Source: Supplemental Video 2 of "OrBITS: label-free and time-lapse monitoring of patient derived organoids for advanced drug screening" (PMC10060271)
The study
The authors develop OrBITS, software that uses a convolutional neural network to find and follow patient-derived organoids in brightfield images, and compare it with fluorescent dyes and standard viability assays.

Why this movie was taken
It belongs to the comparison of brightfield detection with Hoechst staining. Human NSCLC_006N cells, from lung tissue distant from a patient's tumour, were seeded as single cells at 500 per well in a 384-well plate; no drug is mentioned. The whole well is shown (4x objective according to the methods). Top left: brightfield. Top middle: fluorescence, blue = Hoechst (nuclei), green = Cytotox Green (cell death marker). Bottom left: multi-coloured brightfield-based mask of identified objects. Bottom middle: tracks of object movement. Right: plots of counts, area, and mean intensity and area for green and blue; their x axes carry no unit. Images are 4 h apart according to the supplement; no clock or scale bar is visible.

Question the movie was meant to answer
Can objects in the well be identified and followed over time from brightfield images alone, and how do their number, size, position and fluorescence behave?

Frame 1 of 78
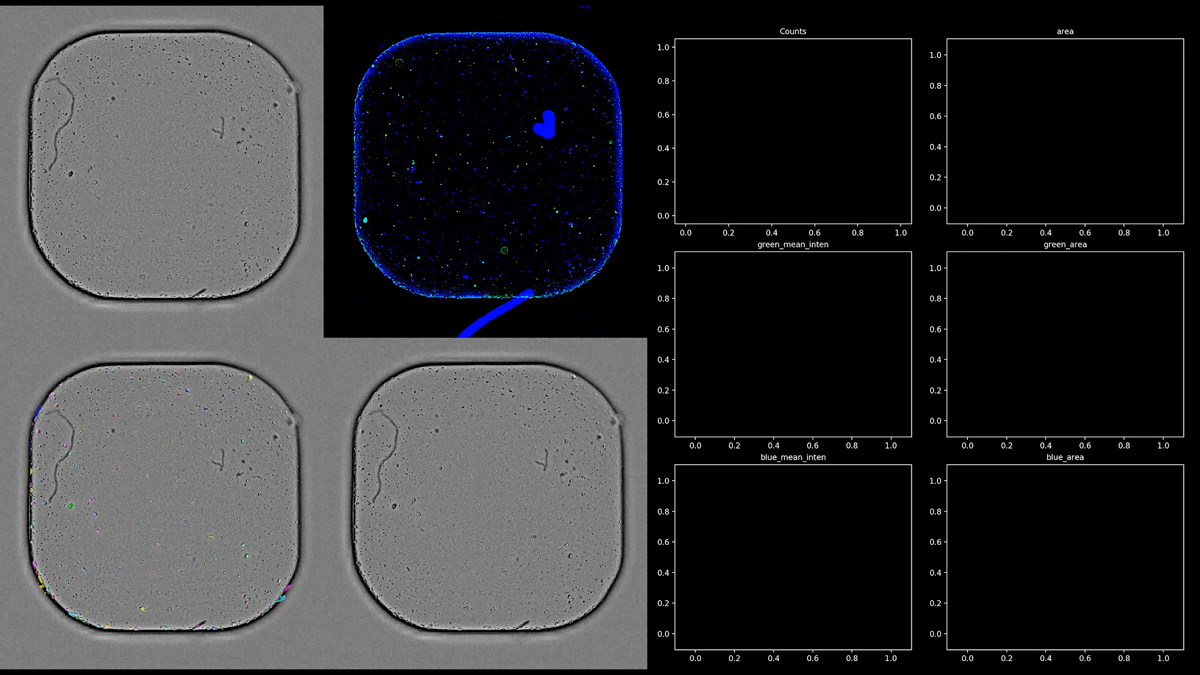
The cells are at the starting point of organoid culture: dissociated human lung cells, taken away from the patient's tumour, lie scattered through the well as small separate bodies, apart from one irregular clump near a wall and a few larger bodies that may be cell aggregates or debris. In other airway cultures, single basal progenitors divide and stay attached, giving clonal spheres that later open a lumen (PMC11432080), while many of their neighbours never divide or die. Growth here should therefore appear as a minority of objects enlarging, rather than as all the cells expanding together.

Hoechst enters cells and binds DNA, so its many fine points mark nuclei whether the cells are alive or dying. Cytotox Green reaches DNA only once the plasma membrane fails; its scattered points suggest that some cells are already dead, probably from dissociation and seeding. About three quarters of the bright Cytotox signal lies along the well rim, where dead cells, debris or edge fluorescence could all contribute. The large, intense Hoechst-channel shapes match fibres in brightfield, so they are not nuclei.

The experiment asks whether brightfield alone can follow these cells as they grow, move or die. The mask marks many small bodies, but more than half of its area is rim patches, where edge contrast may mislead it, and it leaves most Hoechst points unmarked; many cells are probably still too small to qualify. There are no tracks or plotted values yet, so growth and movement remain unknown.

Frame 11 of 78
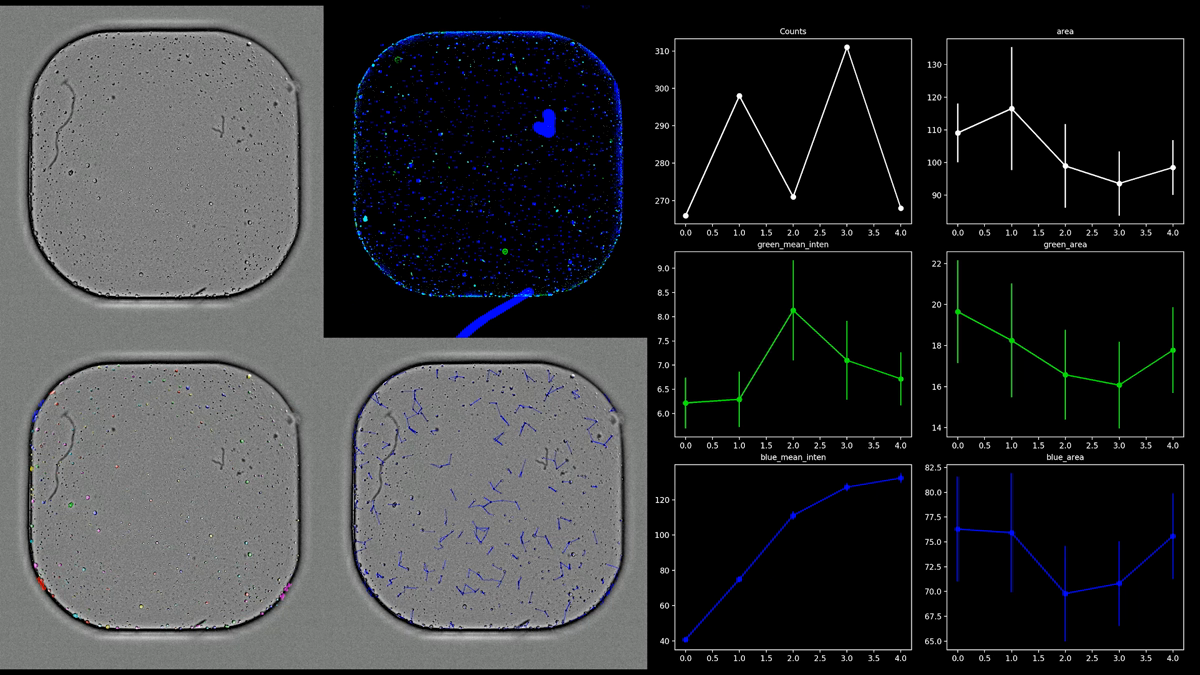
The cells are taking up Hoechst over roughly the first 16 h, if each plotted point is one 4 h image, but they are not yet measurably building organoids. Mean Hoechst intensity climbs from about 40 to 132 and is levelling off, while Hoechst area stays near 70-76 with overlapping error bars. That pattern fits dye crossing membranes and approaching saturation on DNA better than nuclear gain through division, which should raise area too.

Object number swings between 266 and 311 without a trend, and mean area shows no sustained rise. Any early division is therefore hidden or rare, perhaps because cells are still recovering from dissociation. The mask is also a blunt gauge here, because about half its area is still rim patches. Mean Cytotox Green rises briefly then falls back, and nearly all the interior points stained at the start are still stained in the same places, so there is no evidence of a lasting wave of death.

The cells stay put: Hoechst-stained bodies shift between images by only a small fraction of the distance to their nearest neighbour. The angular tracks have segments about as long as that neighbour spacing, so they mostly link one cell to the next rather than recording migration.

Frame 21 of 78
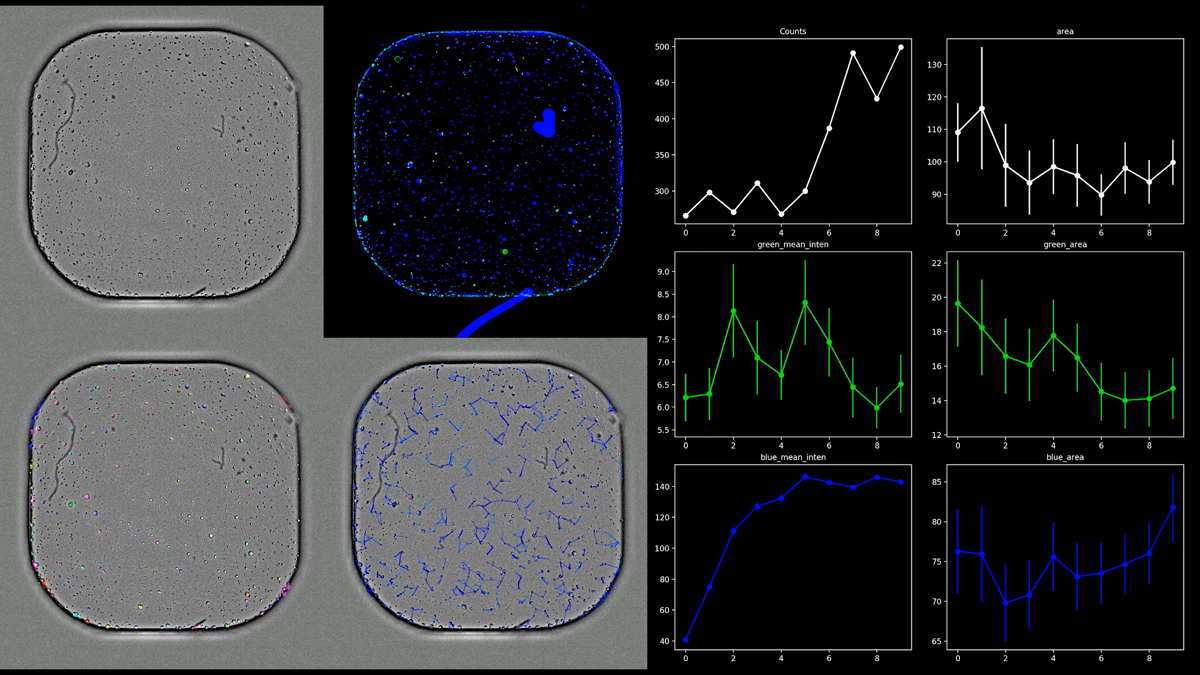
The cells are probably changing enough to be recognised from brightfield, rather than dividing fast enough to explain the jump in number. Counts hold near 270-300 until about 20 h, reach 491 by 28 h, dip to 428, then return to 499 by 36 h. A rise of over 60% in 8 h is too quick for most primary human epithelial cells, and the dip points to objects crossing a detection limit. Hoechst agrees: away from the rim, the number of stained points stays near 820-910 throughout, so the mask is finding bodies that were already there. Cell enlargement, early divisions or settling into focus could each contribute, and at 28 h the rim patches also expand; small newcomers would keep mean area near 90-100.

Hoechst intensity has plateaued near 140-146, supporting the idea that the dye is approaching equilibrium with DNA. Its area reaches 82 only at the last point, a possible but unproven sign of nuclear gain.

Cytotox Green peaks again, then falls. Dead cells do not regain intact membranes, so newly counted, mostly unstained objects probably dilute the mean. There is still no clear death wave.

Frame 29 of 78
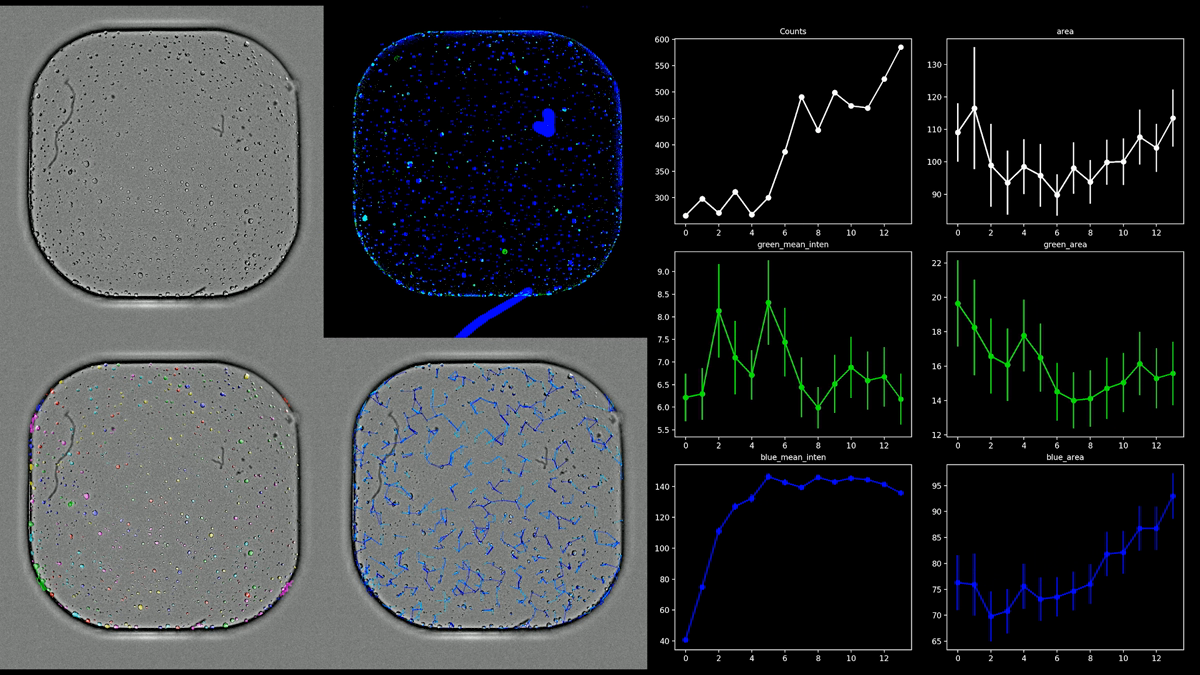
The cells have probably begun to grow, with the earliest clusters perhaps forming. From about 36 to 52 h, mean object area rises from roughly 100 to 113 and Hoechst area from 82 to 93, so the possible nuclear gain noted at 36 h is now a sustained trend. Division with daughters staying attached would produce this, but so would nuclei enlarging before mitosis or cells spreading; single divisions cannot be resolved here.

Attached daughters add area, not objects, so the rise in count from about 470 to 585 over the last 8 h probably reflects more cells becoming detectable. Aggregation alone would lower the count, and the bodies hold their positions. Exceeding the 500 seeded is not proof of division: rim patches still make up about two fifths of the masked area, and Hoechst already marks more than 800 points away from the rim, so seeding may have exceeded its nominal number or some points are fragments.

Hoechst intensity slips to about 136, perhaps because a limited dye pool is shared among more DNA or the signal spreads over larger nuclei. Cytotox Green stays low, so swelling of dying cells is an unlikely cause of the enlargement.

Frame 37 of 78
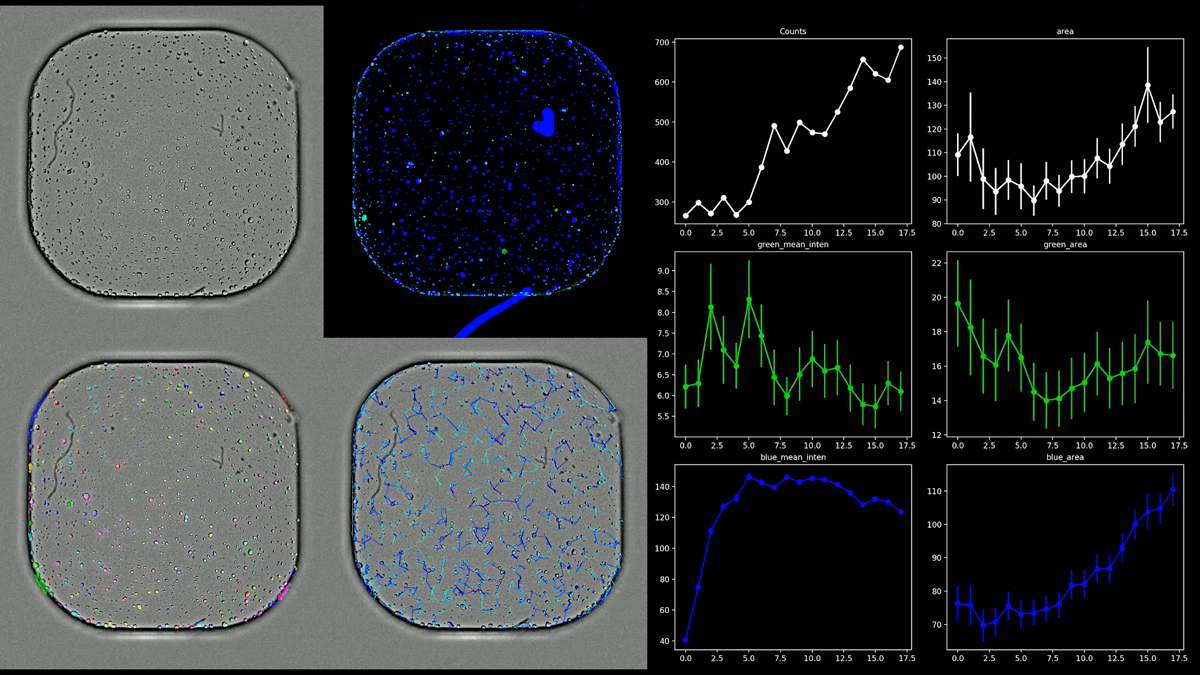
The cells keep enlarging in place, and small clusters are probably emerging from single founders. Between about 52 and 68 h, Hoechst area per object climbs from 93 to 110 and mean object area from about 113 to 127, while bodies across the well look larger but remain scattered, which argues against wholesale aggregation. The area peak of 138 at 60 h is probably not biological: it has a wide error bar, Hoechst area shows no matching spike, and rim detections vary between images.

Division remains the likely driver, though not proven. As Hoechst area rises 18%, its mean intensity falls from 136 to about 123, so the total signal per object gains only around 7%. Either a finite dye pool is being shared among more DNA, or nuclei are swelling and flattening without much replication.

Object counts rise unevenly from 585 to 687, probably as more small growers become detectable. Cytotox Green intensity stays near 6 and its area near 16-17, so death is not keeping pace with growth.

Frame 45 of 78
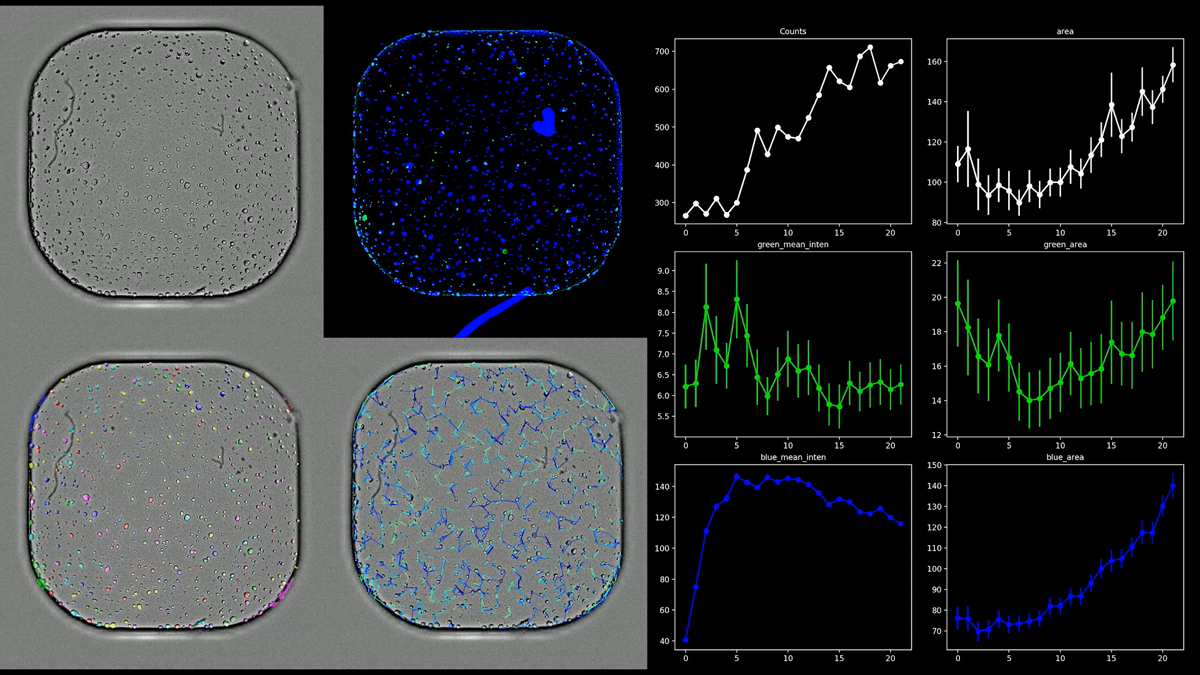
The established cells and clusters are now enlarging faster, while few new ones join the count. Between about 68 and 84 h, mean object area rises from 127 to 158 and Hoechst area from 110 to 140, most steeply over the last 8 h. Counts end near 673, close to where they began. The brief high of 711 at 72 h coincides with larger rim patches, and the dip to 617 at 76 h is probably missed detections: Hoechst shows no loss of stained bodies, and fusion should have raised mean area, which instead fell slightly.

The case for division is stronger: Hoechst intensity drops only to about 116, so area times intensity gains roughly 20% per object, against 7% before. This assumes intensity is averaged over the Hoechst area; nuclear swelling alone would not add signal. If the bodies are roughly spherical, their area gain since 36 h implies about a doubling of volume in 48 h, plausible for primary epithelial cells.

Cytotox Green area creeps up to about 20, but stays near 13% of object area at steady intensity. Most of the bright signal lies on the well rim, so this average partly reports dead cells or debris there; only a small part sits on clusters in the interior, and death is not spreading.

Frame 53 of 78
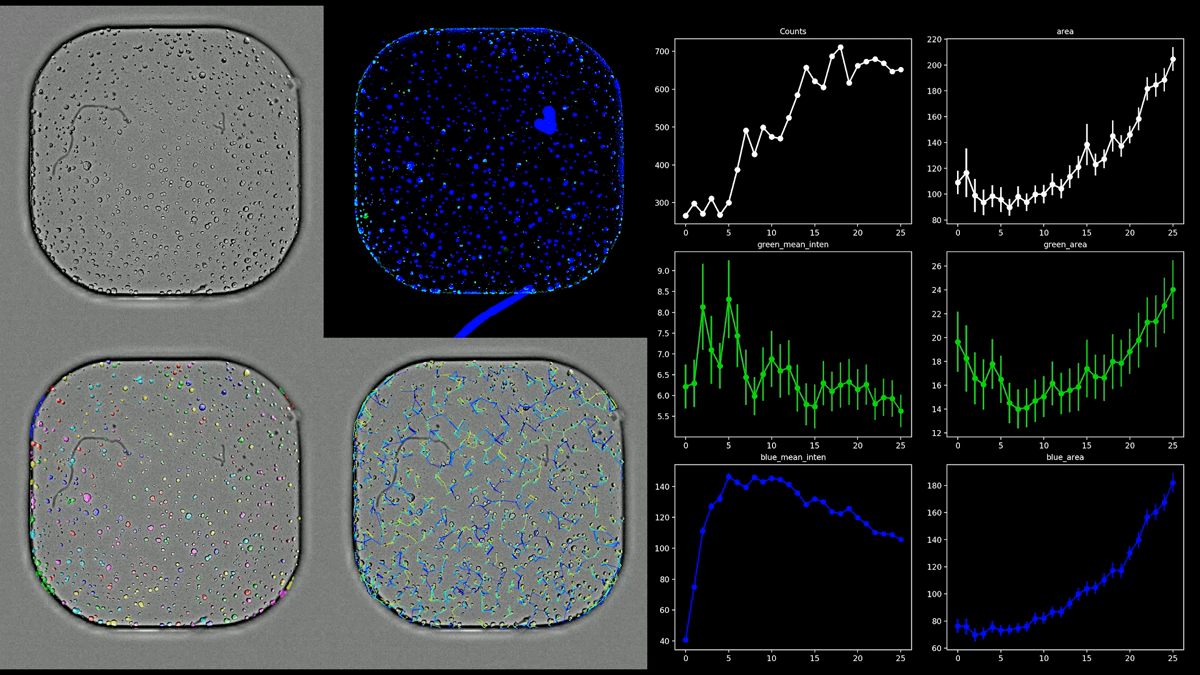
The established clusters keep growing while recruitment of newly detectable objects has stopped. Between about 84 and 100 h, mean object area rises from 158 to 204 and Hoechst area from 140 to 182, while counts drift from 673 to 651; a few touching neighbours now join into one stained body. For roughly spherical bodies, that area gain is nearly a 1.5-fold volume increase in 16 h, faster than before. Part comes in one step at 84-88 h, which a change of focus or mask may exaggerate; the later rise supports real growth.

Between 88 and 92 h the well shifts slightly and a loose fibre swings across it, yet mean area barely changes and the clusters keep their places relative to one another. They are therefore anchored, probably by matrix or by attachment to the bottom, so each grows where its founder lay.

Area times Hoechst intensity gains about 19%, consistent with continuing division. It lags the estimated volume, perhaps through limited dye, cell enlargement or early lumens, though none is resolved.

Cytotox Green area reaches 24, yet remains about 12% of object area while its intensity slips to 5.6, so death still scales with growth or lags slightly.

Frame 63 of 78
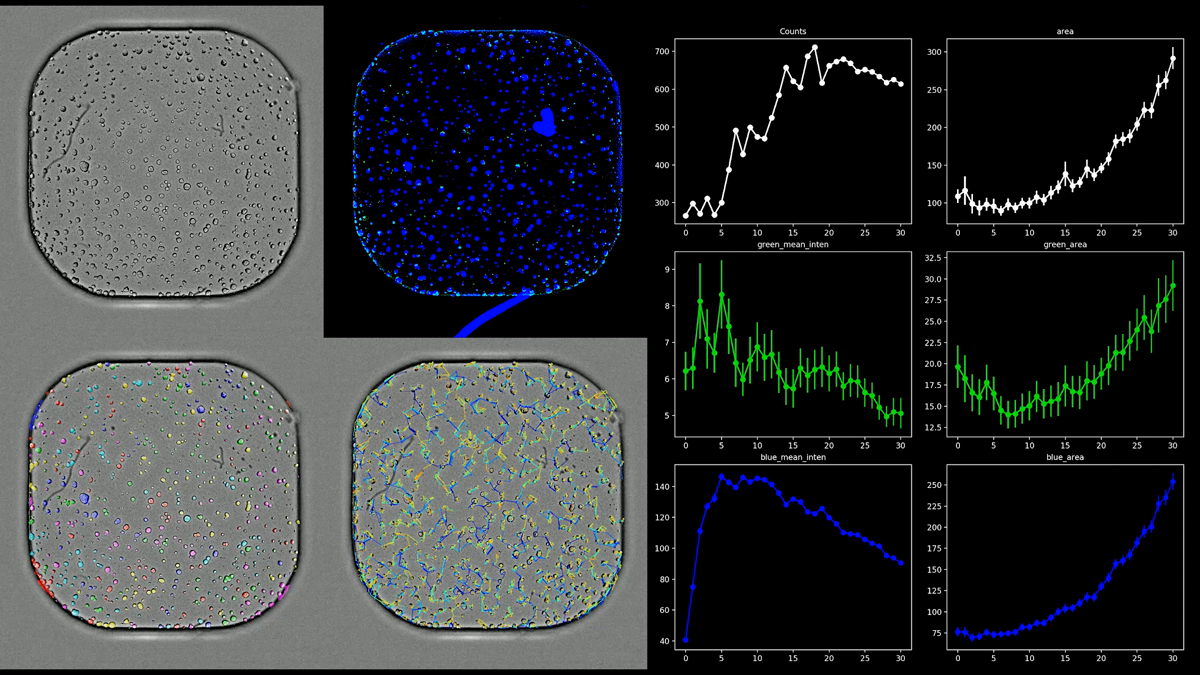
The clusters are still growing fast, probably as daughter cells divide in turn and stay attached. From about 100 to 120 h, mean object area rises from 204 to 291; for roughly spherical bodies, that is about 1.7-fold in volume, a doubling time near 26 h, or nearer 30 h if the steep last point is left out. Growth is probably smoother than the pause at 104-108 h and the jump after it suggest, because the well shifts and then the fibre moves over these images.

Counts fall from 651 to 614, mainly as expanding neighbours touch: between successive images, stained bodies join about ten times per image, with few splits and almost none lost. Joining alone would add only about 6% to mean area, so most enlargement is growth.

Hoechst area, now about 87% of object area, largely traces cluster footprints at this resolution, so it is weak independent evidence for nuclear gain. Area times intensity rises about 18%, well behind estimated volume, which fits dye dilution but could also reflect flattening or lumens.

Cytotox Green area falls to about 10% of object area, so death is increasingly outpaced by growth.

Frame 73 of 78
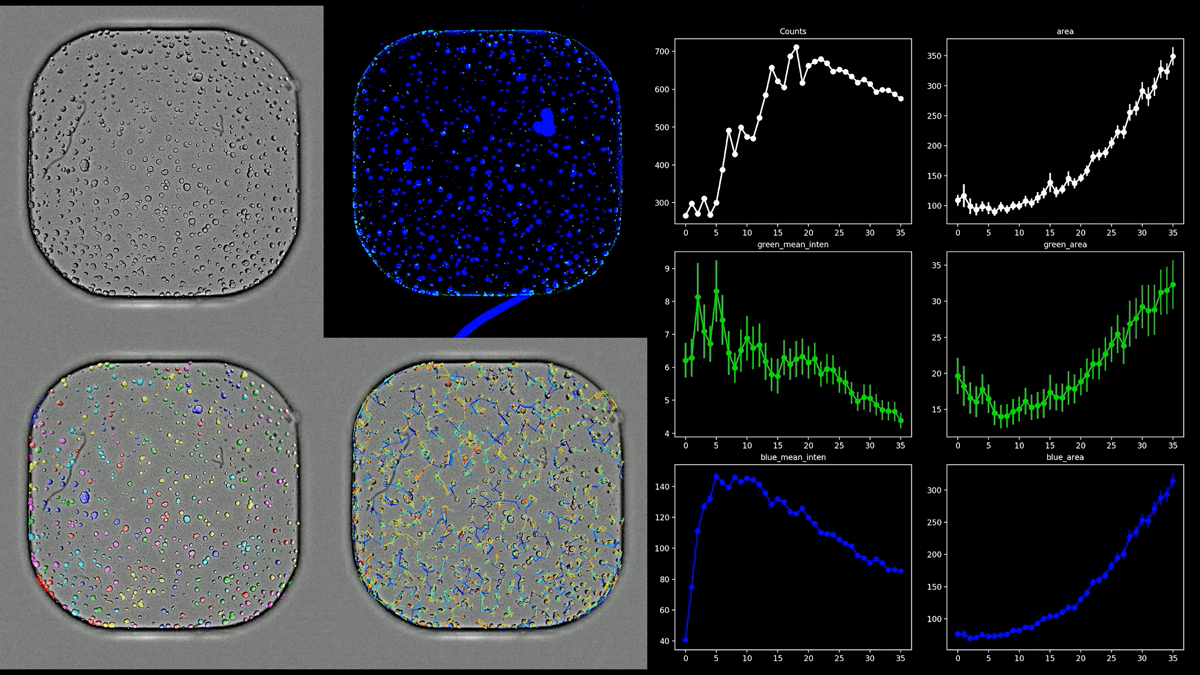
The clusters are still growing, but more slowly, and death is not keeping up. From about 120 to 140 h, mean object area rises from 291 to 350, unevenly. A fit over the interval, assuming spheres, gives a volume doubling of roughly 45 h, against about 27-30 h in the previous interval. Crowding, nutrient use, slower division of inner cells or an effect of the DNA dye could each slow them; the movie does not separate these. Cytotox Green area falls to about 9% of object area and its intensity slips to 4.4, so membrane failure has not caused the slowing.

Counts drift from 614 to 575, mainly because neighbours grow into contact: stained bodies join repeatedly and almost none disappear. Yet total masked area still rises about 13%, which merging alone would not produce, though this is well below the 34% of the previous 20 h.

Hoechst area times intensity rises about 15% per object, but only about 8% summed over all objects. That fits continued division with a finite dye pool, though lumens or limited dye penetration could contribute, and none is resolved here.

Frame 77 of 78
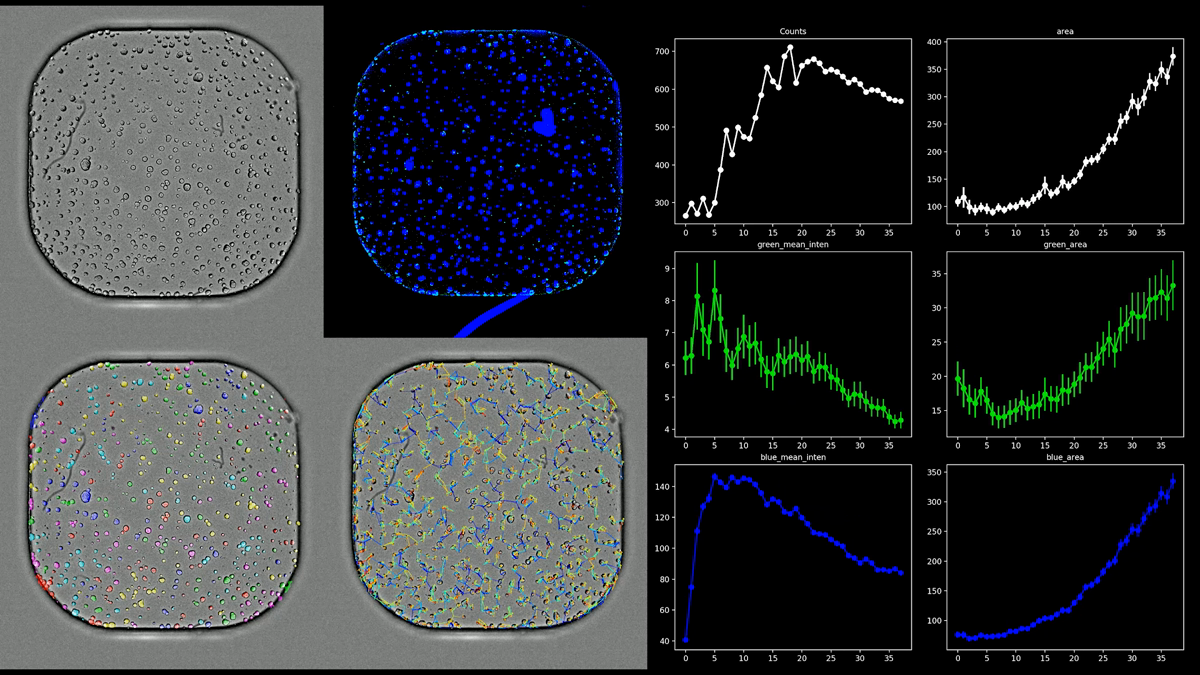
The clusters are still enlarging at the end of the series, at the slower pace reached after 120 h, with no arrest and no late wave of death. Over the last 8 h, mean object area rises from 350 to 373, dipping to about 337 in between. Hoechst area dips too while its intensity edges up, leaving their product flat, so this is better read as focus or mask variation than shrinkage. Counts barely change (575 to 568), so merging explains little of the gain. Fitted from 120 h, volume doubling, assuming spheres, is about 50 h.

Since 24 h, mean area has grown about fourfold, implying roughly three volume doublings, probably through division with daughters staying attached. Growth is uneven between founders: bodies followed in place from 40 h have enlarged about threefold in Hoechst footprint, but some hardly at all and others more than sixfold. Brightfield shows round bodies with dark outlines and pale centres, which is not enough to identify lumens; clonality is also unresolved.

Cytotox Green area stays near 9% of object area. About 70% of its bright signal lies along the well rim, where dead cells or debris may collect. In the interior, about half sits on clusters, often at their edges, so a few cells in or on them probably die while the clusters keep growing.

